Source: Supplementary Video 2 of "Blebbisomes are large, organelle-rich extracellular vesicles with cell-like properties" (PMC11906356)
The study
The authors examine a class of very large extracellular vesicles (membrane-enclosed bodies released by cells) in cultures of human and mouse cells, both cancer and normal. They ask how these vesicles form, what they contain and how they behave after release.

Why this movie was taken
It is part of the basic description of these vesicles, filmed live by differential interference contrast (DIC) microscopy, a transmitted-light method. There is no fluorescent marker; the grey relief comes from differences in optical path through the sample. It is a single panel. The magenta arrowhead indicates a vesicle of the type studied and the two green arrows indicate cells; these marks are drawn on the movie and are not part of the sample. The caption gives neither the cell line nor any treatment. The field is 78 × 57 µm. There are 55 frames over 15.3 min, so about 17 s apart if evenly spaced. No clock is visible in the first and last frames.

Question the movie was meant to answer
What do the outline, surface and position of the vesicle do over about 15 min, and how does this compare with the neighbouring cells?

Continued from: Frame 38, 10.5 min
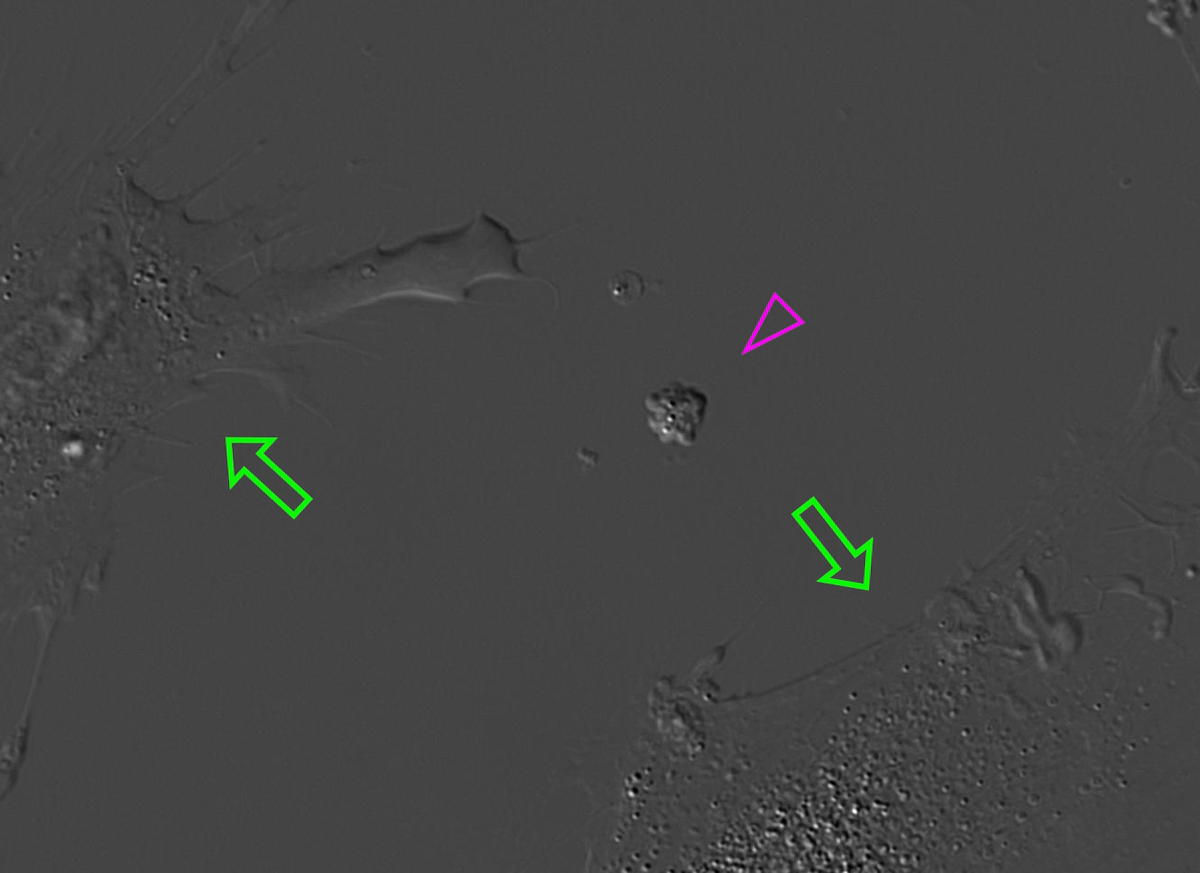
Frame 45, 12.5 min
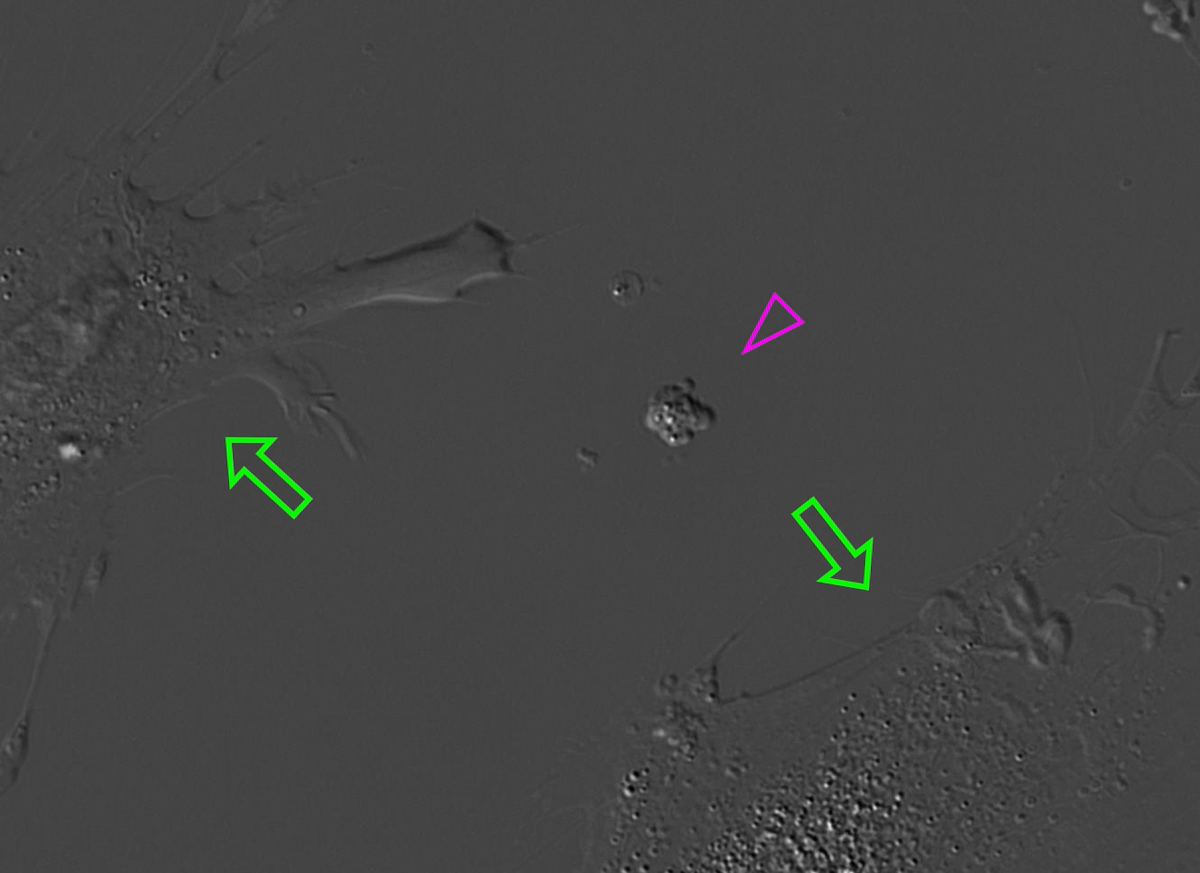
The vesicle pushes out its largest lobes so far without moving. A small lobe facing the left-hand cell stands out by 11.3–11.6 min; by 11.9 min a broader one bulges about 0.5 µm from the opposite side within about 17 s, and by 12.2 min a round bud just under 1 µm across stands on the upper rim. Bud and broad lobe persist at 12.5 min, and the span grows from about 4.4 to 4.8 µm. Lobes arising on different sides within a minute suit local cortical weakening under internal pressure. Several internal granules remain traceable with shifts of under about 0.5 µm, so a rigid body turning hidden lobes into view is unlikely.

The left-hand cell shifts its protrusive activity to its lower flank. A thin arc there thickens into a fan, then a finger-ribbed lamella about 3 µm longer, probably by actin assembly along an existing fibre. The main lamella slips back slightly, while a vacuole in it travels 4–5 µm toward the cell body, as expected of a macropinosome carried inward, if it is the same one throughout.

The granular cell breaks its corner ridge into smaller lobes, while its long margin stays taut.

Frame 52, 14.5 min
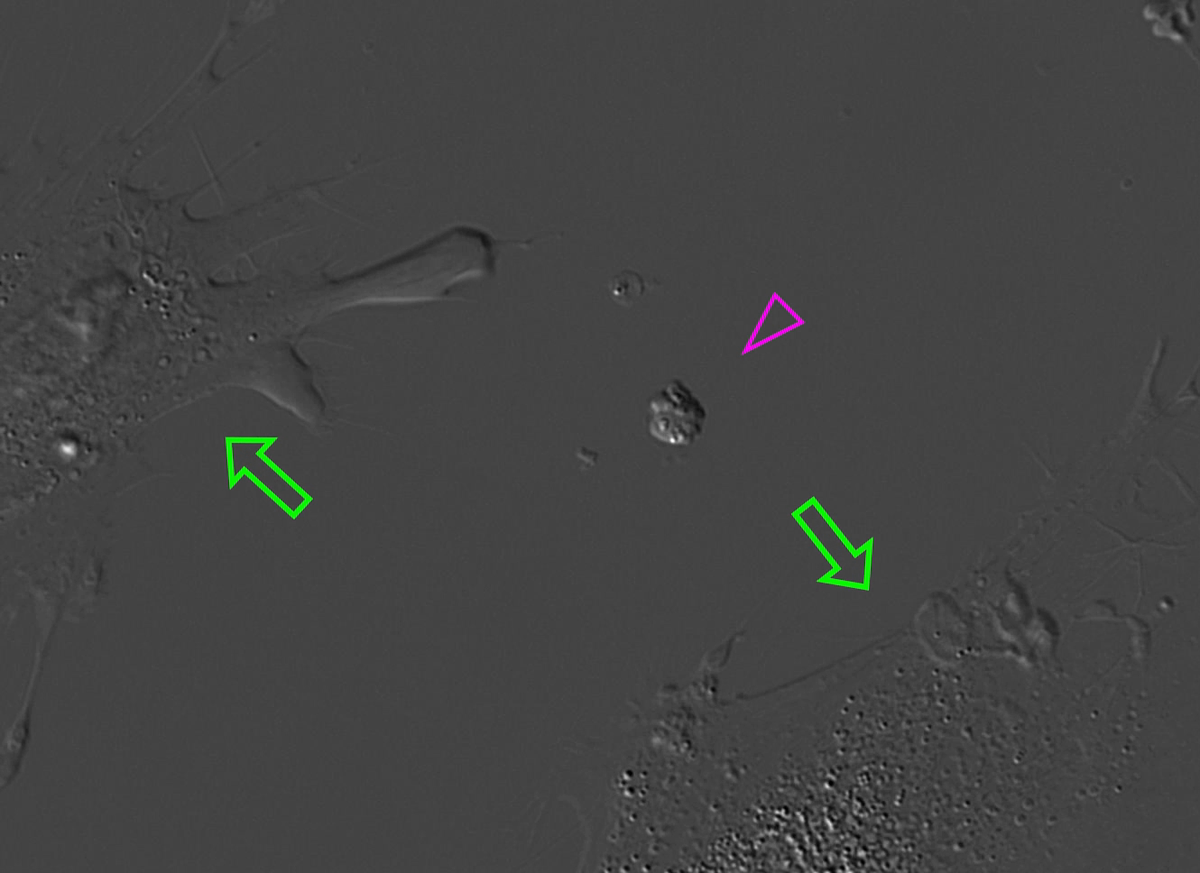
The vesicle takes back its largest lobe, completing an extension-and-retraction cycle of about two minutes. The broad lobe facing away from the left-hand cell shrinks from about 12.8 min and is drawn in by 14.2 min, so the width falls from about 4.8 to 3.9 µm. Retraction over 1–2 min is usual for blebs, and is thought to follow re-formation of a contractile cortex beneath the membrane [PMC4632591]. The round bud on the upper rim fares differently: it leans along the rim, is still a narrow hump at 13.6 min, and then merges into a tapered upper end, so the height barely changes. It may have been remodelled rather than withdrawn. The internal granules also rearrange after about 13.3 min, so some turning or internal flow is harder to exclude here, but the vesicle stays in place and no released fragment is visible.

The left-hand cell swings and then loses the fingers of its lower lamella by 13.6 min, while the sheet behind them fills forward about 2 µm and becomes smooth and pointed, probably as actin assembly shifts from ribs to a continuous front. Its main lamella retracts about 1 µm, rounding and thickening at the tip. The vacuole travels about 3 µm farther inward, supporting its reading as a macropinosome.

The granular cell broadens its spike into a small blade; its long margin holds.

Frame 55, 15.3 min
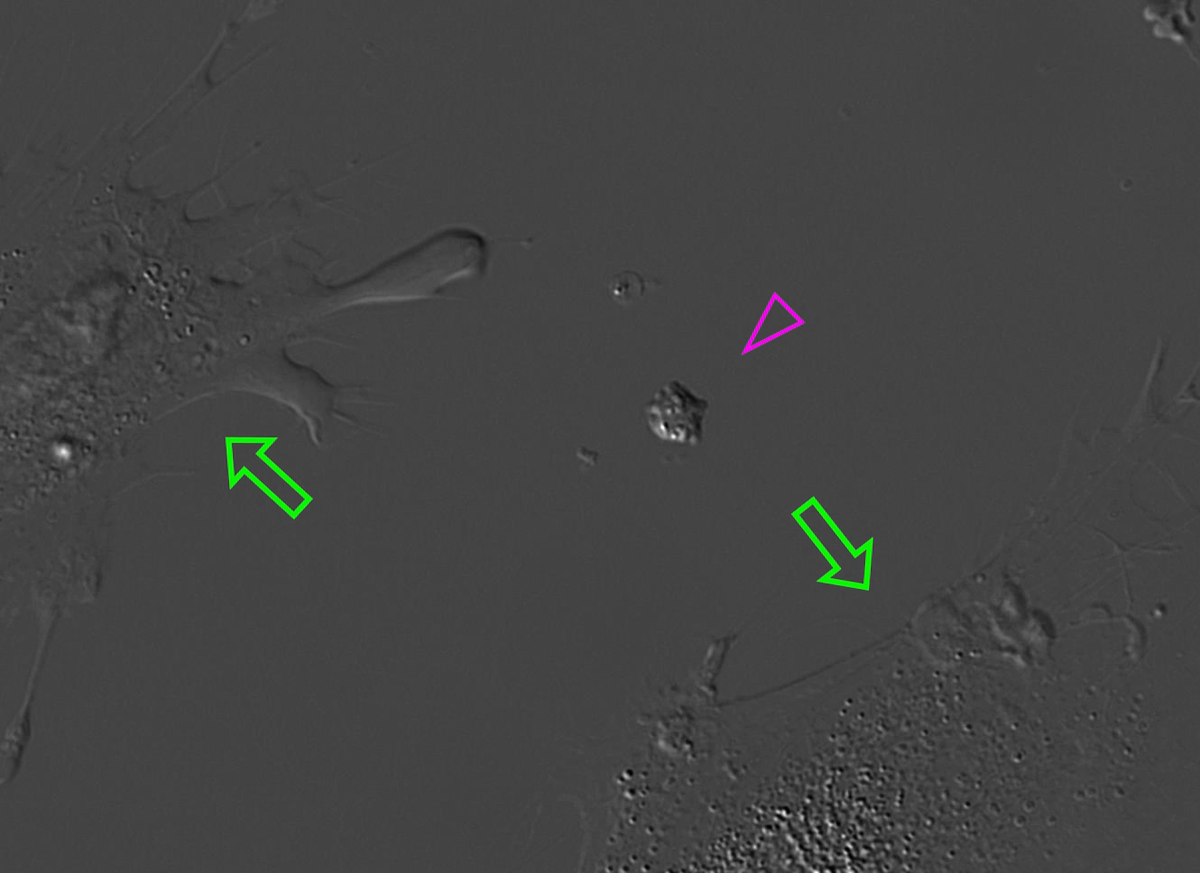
The vesicle is still reshaping as the movie ends, and its last change fits blebbing less well than the rounded lobes did. At 15.0 min it has a tapered upper end, a nearly straight side away from the left-hand cell and a small bump at its lower corner; within about 17 s that side becomes concave below a sharp new corner. Pressure makes rounded bulges, so such points, like the tapered projection seen at 7.4–8.5 min, suggest that actin-based projections or retracted, tethered membrane also contribute. Over 15 min it has stayed in place at about 4 µm across while the neighbouring round body kept its shape, which argues for retained cortical activity, though DIC cannot identify the machinery.

The left-hand cell reworks its lower lamella, moving the front about 1 µm outward, restoring fine projections ahead of it and drawing one corner into a curled tail. Its main lamella slips back slightly.

The granular cell loses definition in a ring-shaped fold, probably a ruffle subsiding, beside its steady long margin, while thin spikes change along the adjoining edge. Its small blade becomes blunter.

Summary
The vesicle behaves like a body that keeps part of a cell's mechanical activity but does not migrate. It stays about 4 µm across and in place while lobes come and go around its rim. It loses its lower knob and forms rounded lobes by 2.5 min, then raises a round bud at 3.4 min that merges by 4.2 min. It is briefly compact at about 6 min. Further lobes follow at 6.5–7.9 min, at 8.8 min (subsiding from 9.6 min) and at 11.9 min (drawn in by 14.2 min). A second bud, present at 12.2 min, melts into a tapered end. Pointed shapes appear at 7.4–8.5 and 15.3 min. Pressure-driven blebs, retracted by a contractile cortex, probably explain the rounded lobes; the points suggest another process.

The left-hand cell probably uses actin-driven protrusion and adhesion to turn a broad sheet (2.5 min) into a narrow lamella, whose tip gains about 7 µm by 12.5 min and then slips back. It then builds a second lamella lower on its flank. The granular cell buds bleb-like lobes at one corner and ruffles at the other. The margin between them looks taut from moment to moment, but over the whole movie it straightens slightly and its ruffled upper end creeps about 2–3 µm.

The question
The movie answers this largely for outline, surface and position. The vesicle's outline and surface change repeatedly, while its centre shifts by less than about 0.5 µm. The best evidence for active extension and retraction is the lobe out at 8.8 min and the larger one at 11.9 min: in each the rim moves out about 0.5 µm within about 17 s and is drawn in within one to two and a half minutes. In blebbing cells, blebs expand over 10–30 s and retract over 1–2 min [PMC4632591]. The neighbouring round body stays nearly unchanged, which argues against drift or focus. Internal granules keep their order from 6.5 to 10.5 min, shifting under about 0.5 µm while lobes come and go, which argues against rolling; after about 13.3 min they rearrange, so turning is less well excluded there. In a companion recording from the same study, a solvent-treated vesicle keeps reshaping, whereas one treated with the apoptosis inducer raptinal stops changing once its membrane integrity is lost, so continuing change is not what a dead body shows.

The left-hand cell extends lamellae over several micrometres; the vesicle makes no such sheet. Its local changes of about 1 µm or less look more like the lobes at the granular cell's corner, so it seems to share one mode of cell surface activity. One vesicle cannot represent the class, and unlabelled DIC cannot show actin, myosin or an energy source.

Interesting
First, the vesicle shows rounded lobes, fine bumps and, at least twice, pointed shapes. It may switch between blebbing and actin-based projection, or the points may be membrane held at its tips as the rest retracts. I am fairly sure of the shapes but unsure of the mechanism. Labelling membrane and F-actin in fast 3D imaging, then inhibiting myosin II, Arp2/3 or ATP production, would test this.

Second, the smaller round body keeps its shape and its off-centre granule throughout. Detached bodies may differ in whether they retain cortex or metabolism, or this one may be spent or simply debris. The contrast is clear, but it rests on one pair. Membrane, actin and mitochondrial-potential dyes across many bodies would test it.

Third, the granular cell's ring-shaped fold and neighbouring ruffles shift a few micrometres along the margin and lose definition by 15.3 min. They could be circular dorsal ruffles leading to macropinocytosis, or folds left by a slipping adhesion. My confidence is low to moderate. Fluorescent dextran uptake with an adhesion marker would distinguish these.

